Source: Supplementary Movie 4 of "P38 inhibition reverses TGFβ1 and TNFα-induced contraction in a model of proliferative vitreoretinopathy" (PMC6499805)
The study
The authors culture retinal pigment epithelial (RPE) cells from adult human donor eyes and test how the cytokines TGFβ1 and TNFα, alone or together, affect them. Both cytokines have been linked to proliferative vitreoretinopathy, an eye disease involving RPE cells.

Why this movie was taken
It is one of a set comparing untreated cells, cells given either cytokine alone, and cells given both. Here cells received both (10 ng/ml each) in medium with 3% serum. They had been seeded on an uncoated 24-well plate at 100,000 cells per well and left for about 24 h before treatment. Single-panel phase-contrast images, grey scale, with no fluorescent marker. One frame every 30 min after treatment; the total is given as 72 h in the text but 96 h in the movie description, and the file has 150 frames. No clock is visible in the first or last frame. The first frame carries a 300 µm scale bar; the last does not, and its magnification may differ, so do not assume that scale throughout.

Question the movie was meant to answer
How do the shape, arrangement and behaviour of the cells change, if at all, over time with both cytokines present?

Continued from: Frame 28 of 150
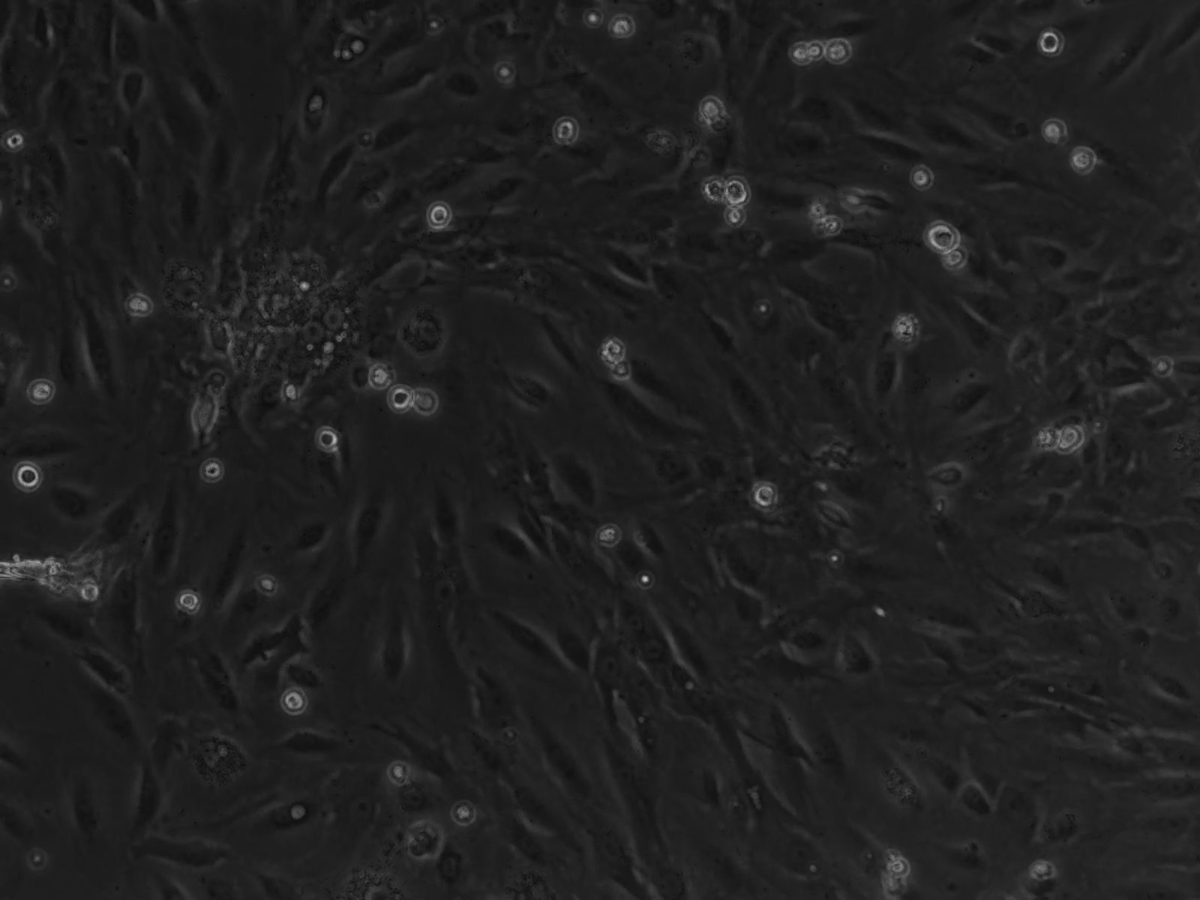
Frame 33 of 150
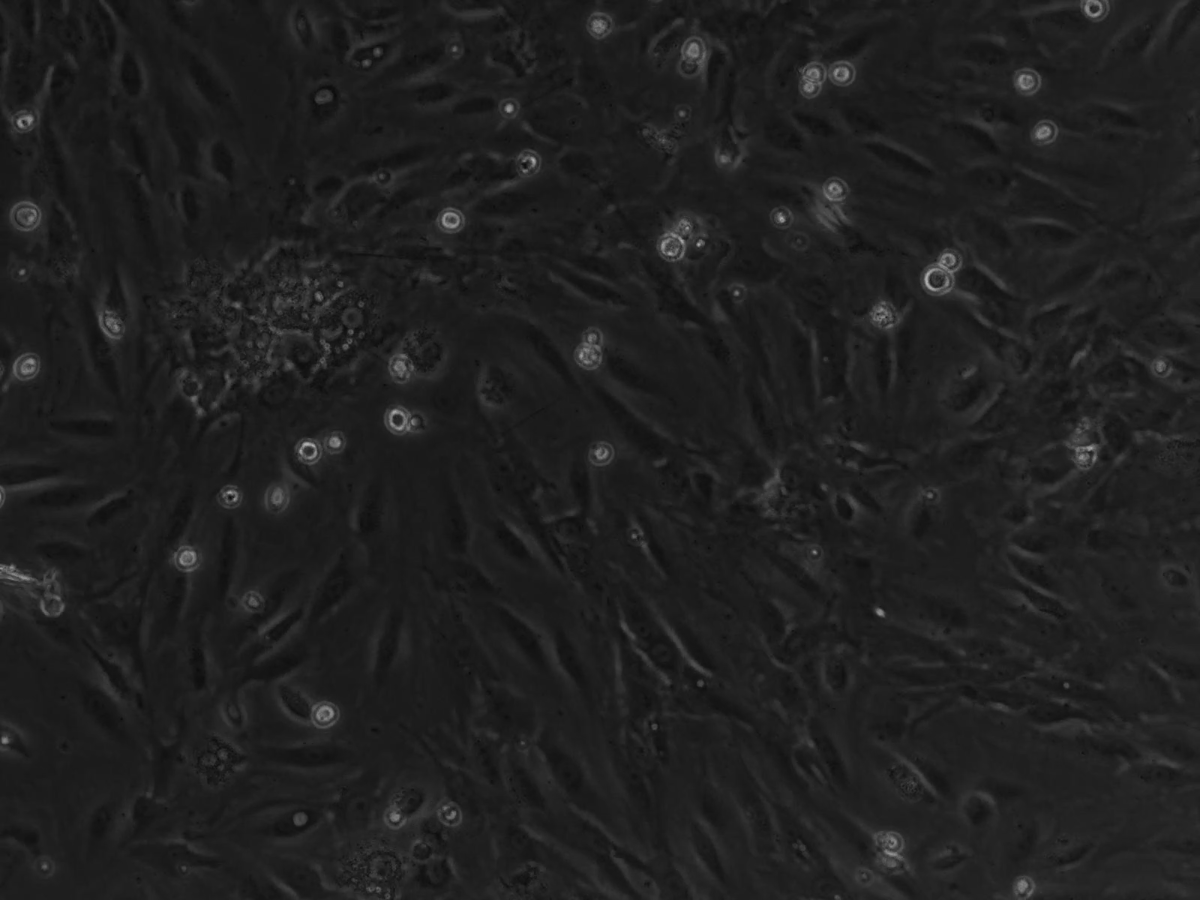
The RPE layer is starting to show local pulling points about 16 h into treatment, though not contraction of the whole sheet. Beyond the aligned spindles, a smooth round cell lengthens over the first hour, then opens into a fan and a star-shaped focus on which spindles and fine processes converge. The cell probably built adhesions and spread; actomyosin tension passing through it could then draw neighbours into line, although contact guidance along a newly spread cell would look similar. Nearby, a thin spindle shortens and rounds up, brightens, elongates into an oval, and about 90 min after rounding is flat again, with no clear daughters, so brief retraction or mitosis both remain possible.

The narrow ridged cell beneath the vesicle-packed patch loses its separate outline and seems to merge with the patch's edge, leaving a more compact mass. The fibrous strand and its round cell withdraw toward the field's edge over about an hour, consistent with tension outside the view or simple drift. The central gap persists.

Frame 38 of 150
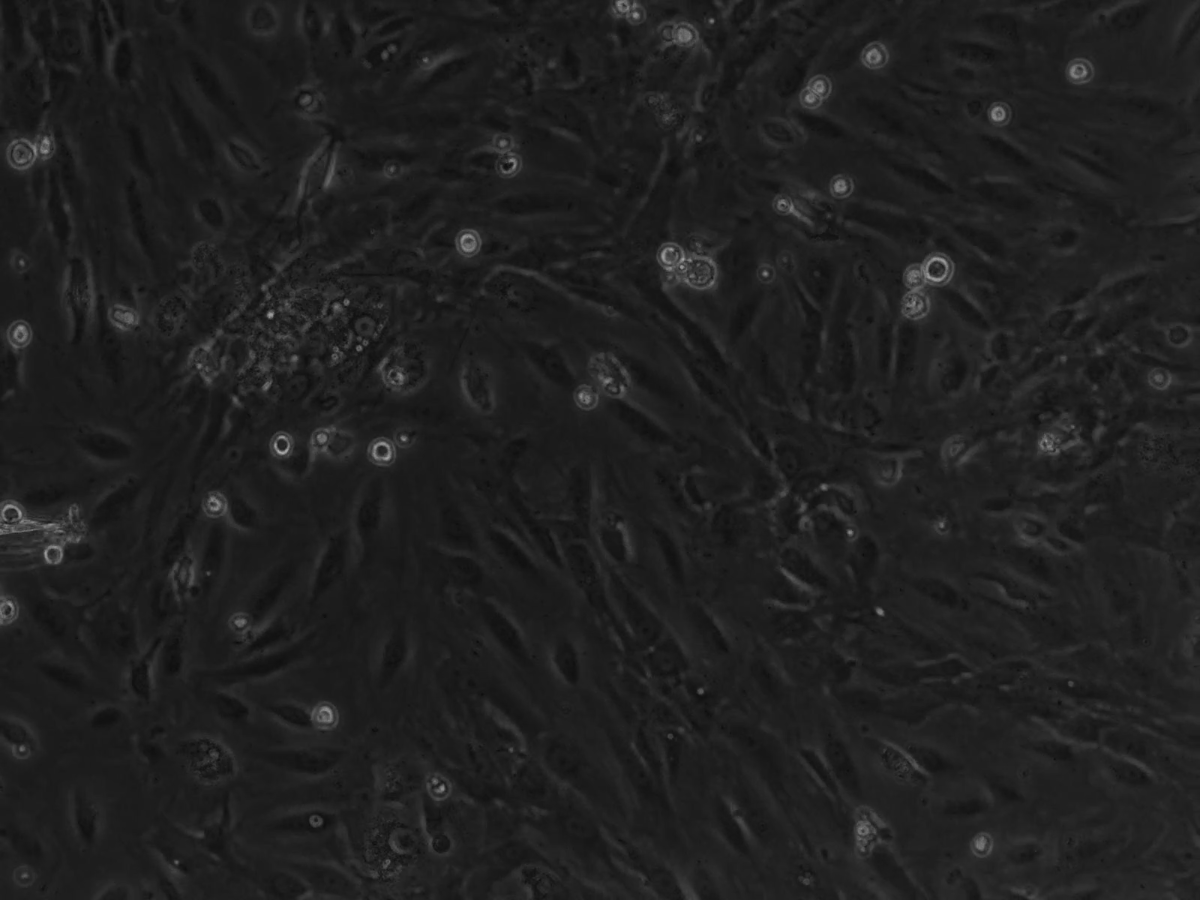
The RPE cells are now joining into cords about 18.5 h into treatment, a clearer multicellular arrangement than the earlier aligned bands. Above the gap, overlapping spindles line up end to end from near the vesicle-packed patch toward the star-shaped focus, and a fainter branch leads away from the gap. The focus itself opens over the last hour into a cluster of curled cells around small clear spaces, so it is being remodelled rather than simply tightening.

A second line of elongated cells builds along one side of the patch and continues beyond both ends, while the patch narrows. Tension transmitted between attached cells, perhaps along matrix, would explain this, and both cytokines could contribute, but crowding and contact guidance remain possible.

Individual switching continues: a round cell below the patch flattens into a lens over the last hour. The fibrous strand moves back into view, so its earlier withdrawal was not sustained retraction. The central gap stays open.

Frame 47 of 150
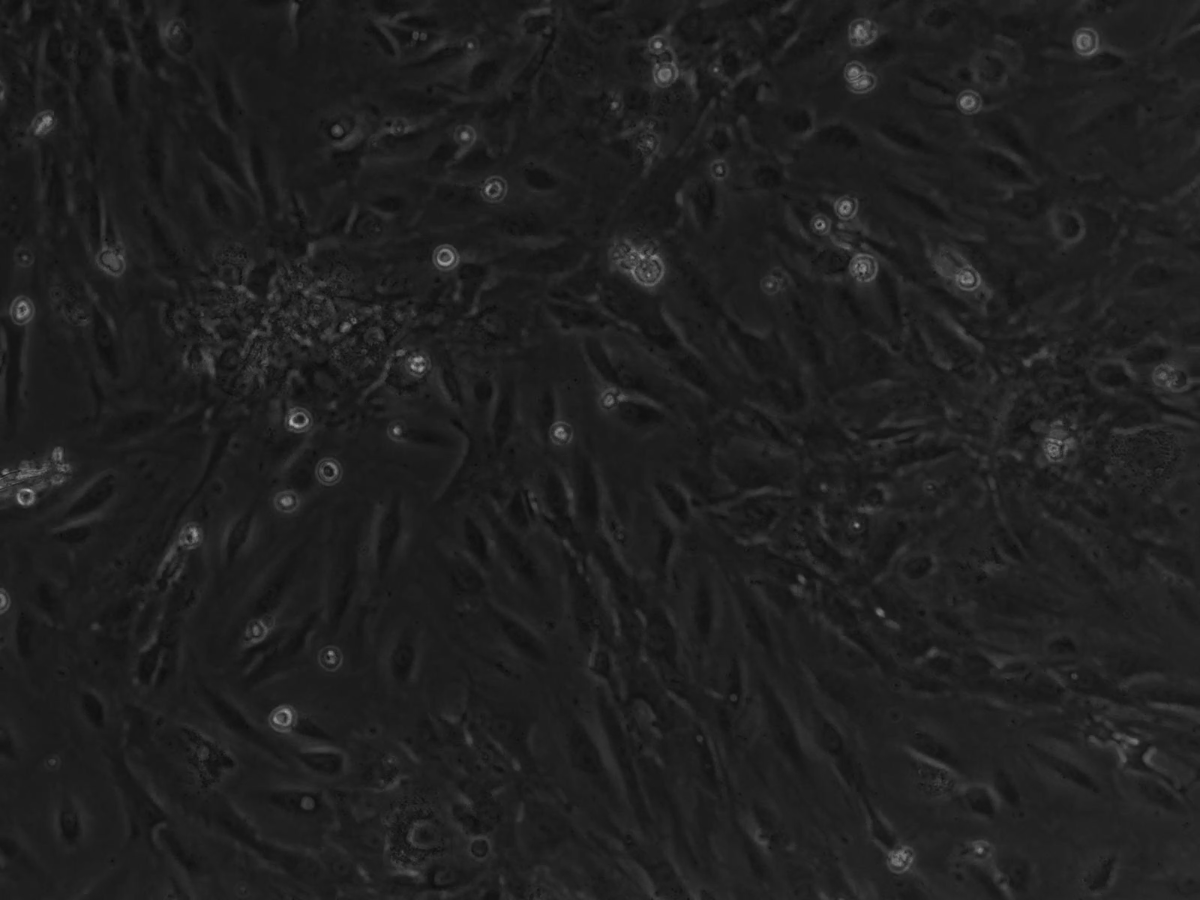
By about 23 h into treatment, the RPE cells are regrouping around the vesicle-packed patch, but the cords are unstable. The line of cells along the patch breaks up within about 90 min, and the end-to-end cord above the gap loosens into separate spindles. Those cords were therefore temporary contacts, not the start of steady tightening as I had suggested.

The patch then broadens and grows short, bright branches around its edge over the next few hours. These are probably processes or thickened margins of cells wedged among the vesicle-laden ones, some gripping outward and some pulling inward; phase contrast cannot show which.

Spindles also move into the central gap, which is now partly filled and no longer simply open. Crawling into free space explains this without division. The star-shaped focus flattens into a looser branching network, while overlapping strands persist below it. Both cytokines may be favouring motility and contractility, but no whole-sheet contraction appears.

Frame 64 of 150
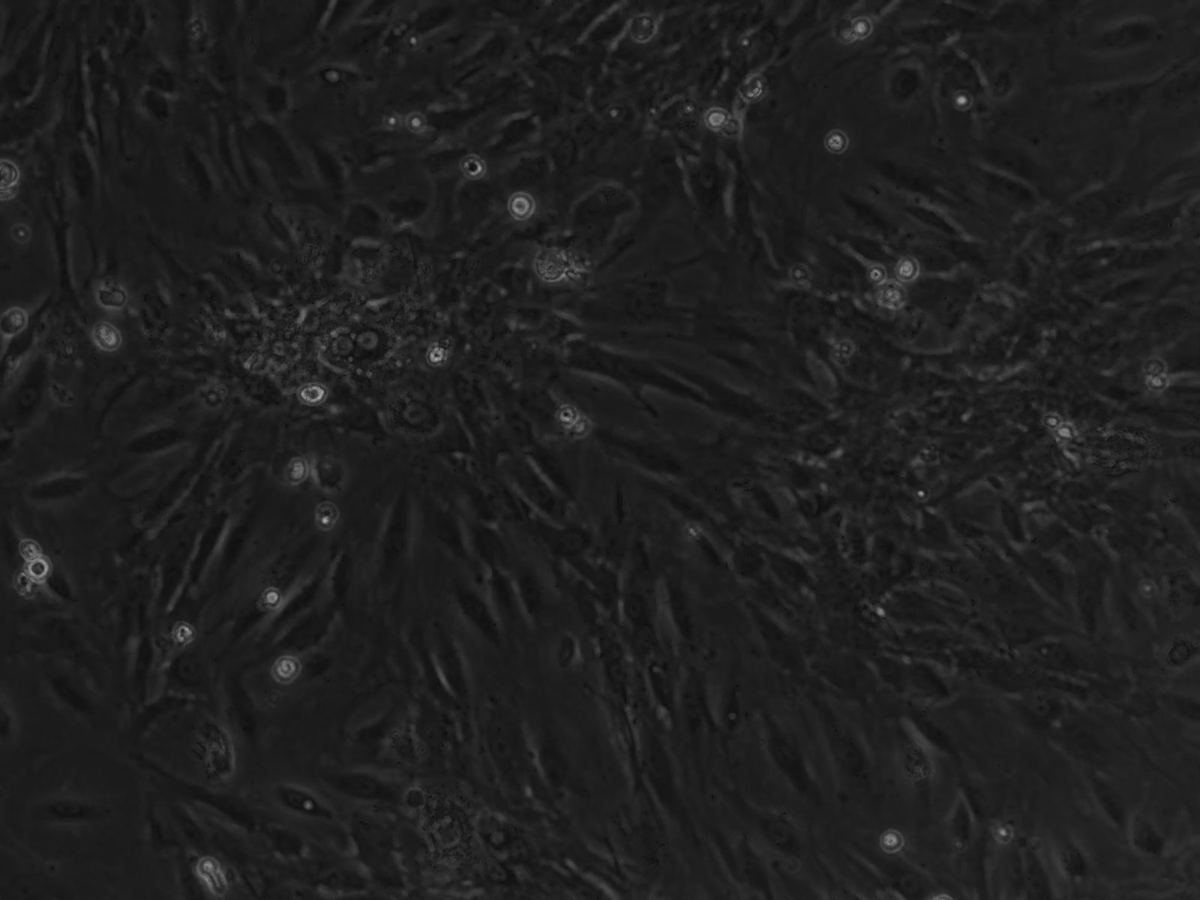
By about 31.5 h, the RPE cells are settling into denser nodes linked by aligned spindles, and this order lasts longer than the earlier cords. Spindles now radiate from the vesicle-packed patch like spokes, including across most of the former central gap; the pattern strengthens over the last several hours. Attached cells pulling through shared matrix could align neighbours this way, and TGFβ1-induced matrix and contractile proteins could plausibly be present by now, but crowding and contact guidance remain alternatives.

The patch does not shrink. It spreads and resolves into several large, granular cells, some with round nucleus- or vacuole-like bodies, so it is not a contracting knot. A broad, ridged zone of overlapping cells now stretches from the former star-shaped focus to a bright, knobbly clump beside another large granular cell, suggesting local crowding or layering.

Single cells still retract briefly, as one beside the patch does before flattening from view. Another spindle draws in and is replaced 30 min later, at about 29 h, by two small, dark cells with a bright border between them, so division probably continues and may add to the crowding. The fibrous strand leaves the field early on, so it was never part of this network.

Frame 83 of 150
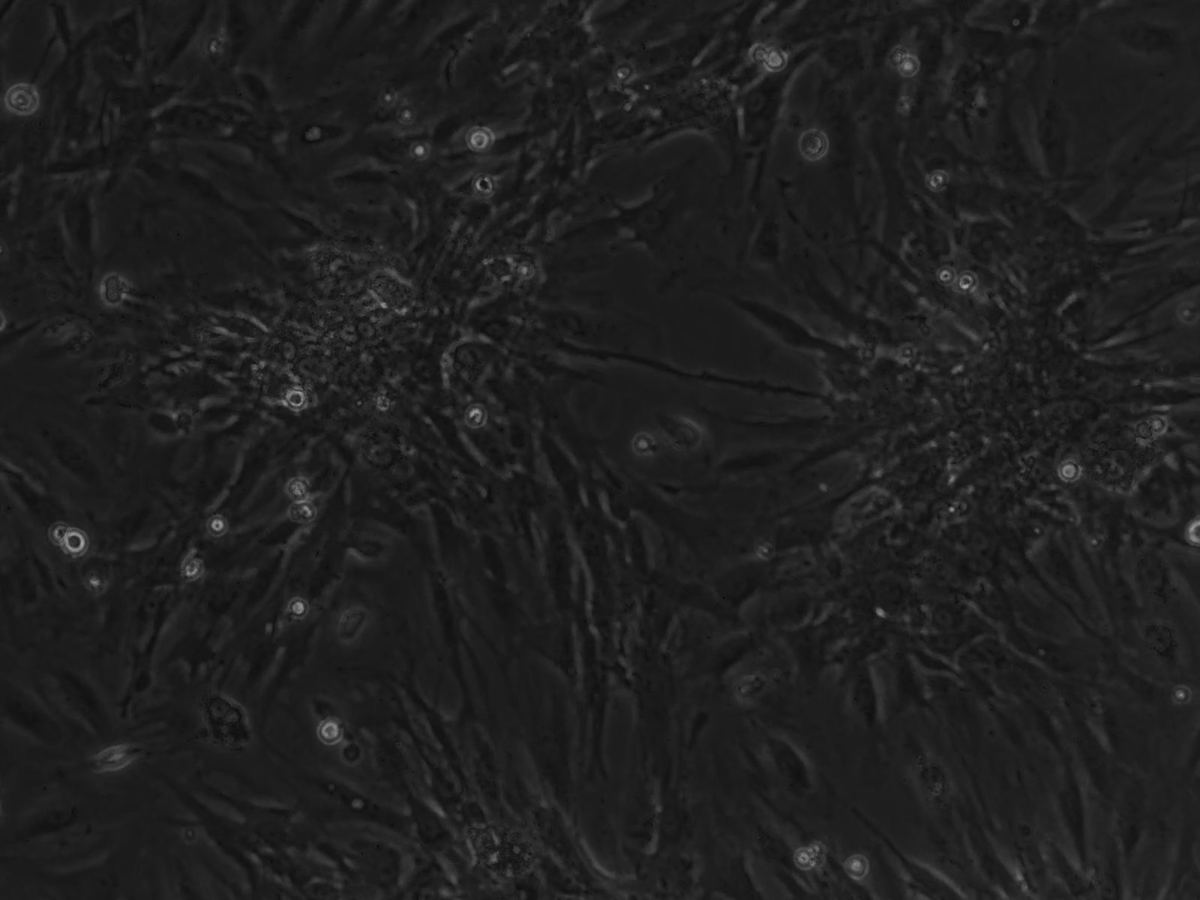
By about 41 h, the RPE cells have built two dense nodes that probably pull against each other. The overlapping zone becomes a second aster over the interval, with spindles converging on it. Its core lies roughly 0.4 mm from the former star-shaped focus, near the knobbly clump and large granular cell, so the old focus ends up at the aster's margin rather than at its centre. Ridged, overlapping cells also crowd the vesicle-packed patch and obscure its large granular cells. The patch thickens without clearly shrinking, so cells are probably gathering or piling up there; my earlier view that it was not a contracting knot now looks too firm.

Between the nodes, the spokes thin out, leaving sparse, smooth ground crossed by a long, narrow strand that persists from about 36 h. Its straight course, the curved cell margin above the cleared area and the tighter spindle bundles below the patch all suggest tension. TGFβ1-driven contractility and matrix production, with TNFα loosening junctions, could produce this, but directed crawling could also contribute.

Loose round cells still drift independently, and the layer stays attached, so contraction is local.

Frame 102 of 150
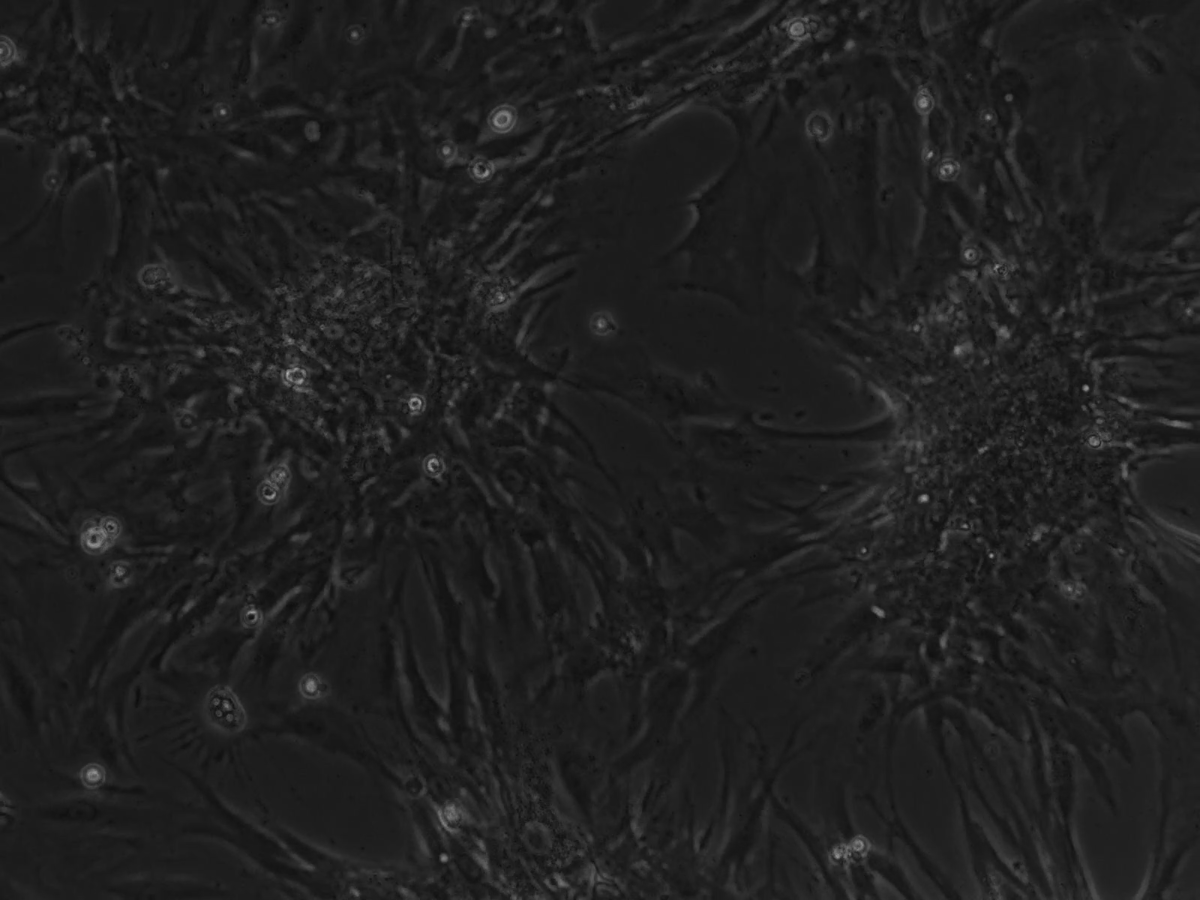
By about 50.5 h, the RPE cells are contracting into separate nodes more strongly than drawing the two nodes together. The second aster narrows and darkens as cells pack inward. Smooth, concave margins appear on the side facing the patch by about 46 h and on the far side by the end, the shape expected when a free edge is pulled taut between anchored spindles. Its centre barely approaches the patch, which stays broad.

The long strand lets go at its aster end. It still spans the gap at about 42.5 h, but by 43 h its tip is free and has drawn back about 0.1 mm; by 45 h it has withdrawn about 0.25 mm toward the patch, which still holds its other end. Recoil away from the break fits a strand under tension, so the nodes could pull on each other through it only until then. A smaller third focus, gathered around a vesicle-laden cell, grows below them, with clear ground opening beside it.

Loss of grip is visible in one vacuolated cell, which rounds up and leaves radiating retraction fibres, while a lens-shaped neighbour repeatedly rounds and respreads. Cytokine-driven actomyosin contraction is plausible, but proof needs the control movies.

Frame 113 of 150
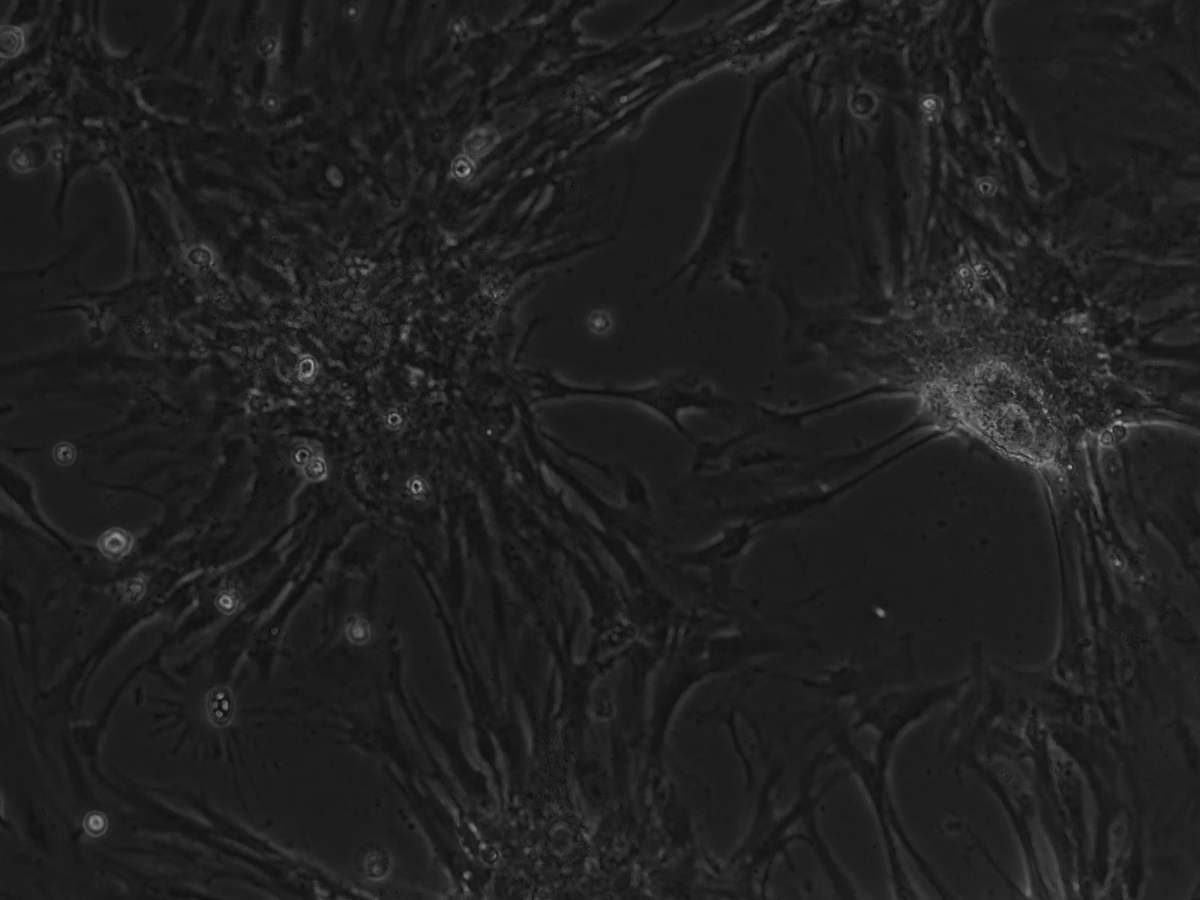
By about 56 h, the second aster has lost its grip along one side and snapped into a compact, three-dimensional mass. Its cells pack together slowly until about 54 h while clear ground opens beneath it; by 55 h the lower part has drawn up into a wedge with a taut, bright margin, still held by spindles and one long thread. An hour later that thread is gone, the margin has recoiled further and the mass is thick and phase-bright, leaving bare ground behind. Slow tension building followed by fast retraction suggests actomyosin pull, probably shared through cell contacts and matrix, exceeding substrate adhesion. Weakening adhesion alone could also trigger it.

The mass recoils toward its surviving upper attachments, not toward the patch, and remains tethered by lateral and lower cables. The patch stays broad and flat, so failure is local. Branched cells again bridge the two nodes, so their connection was not permanently lost.

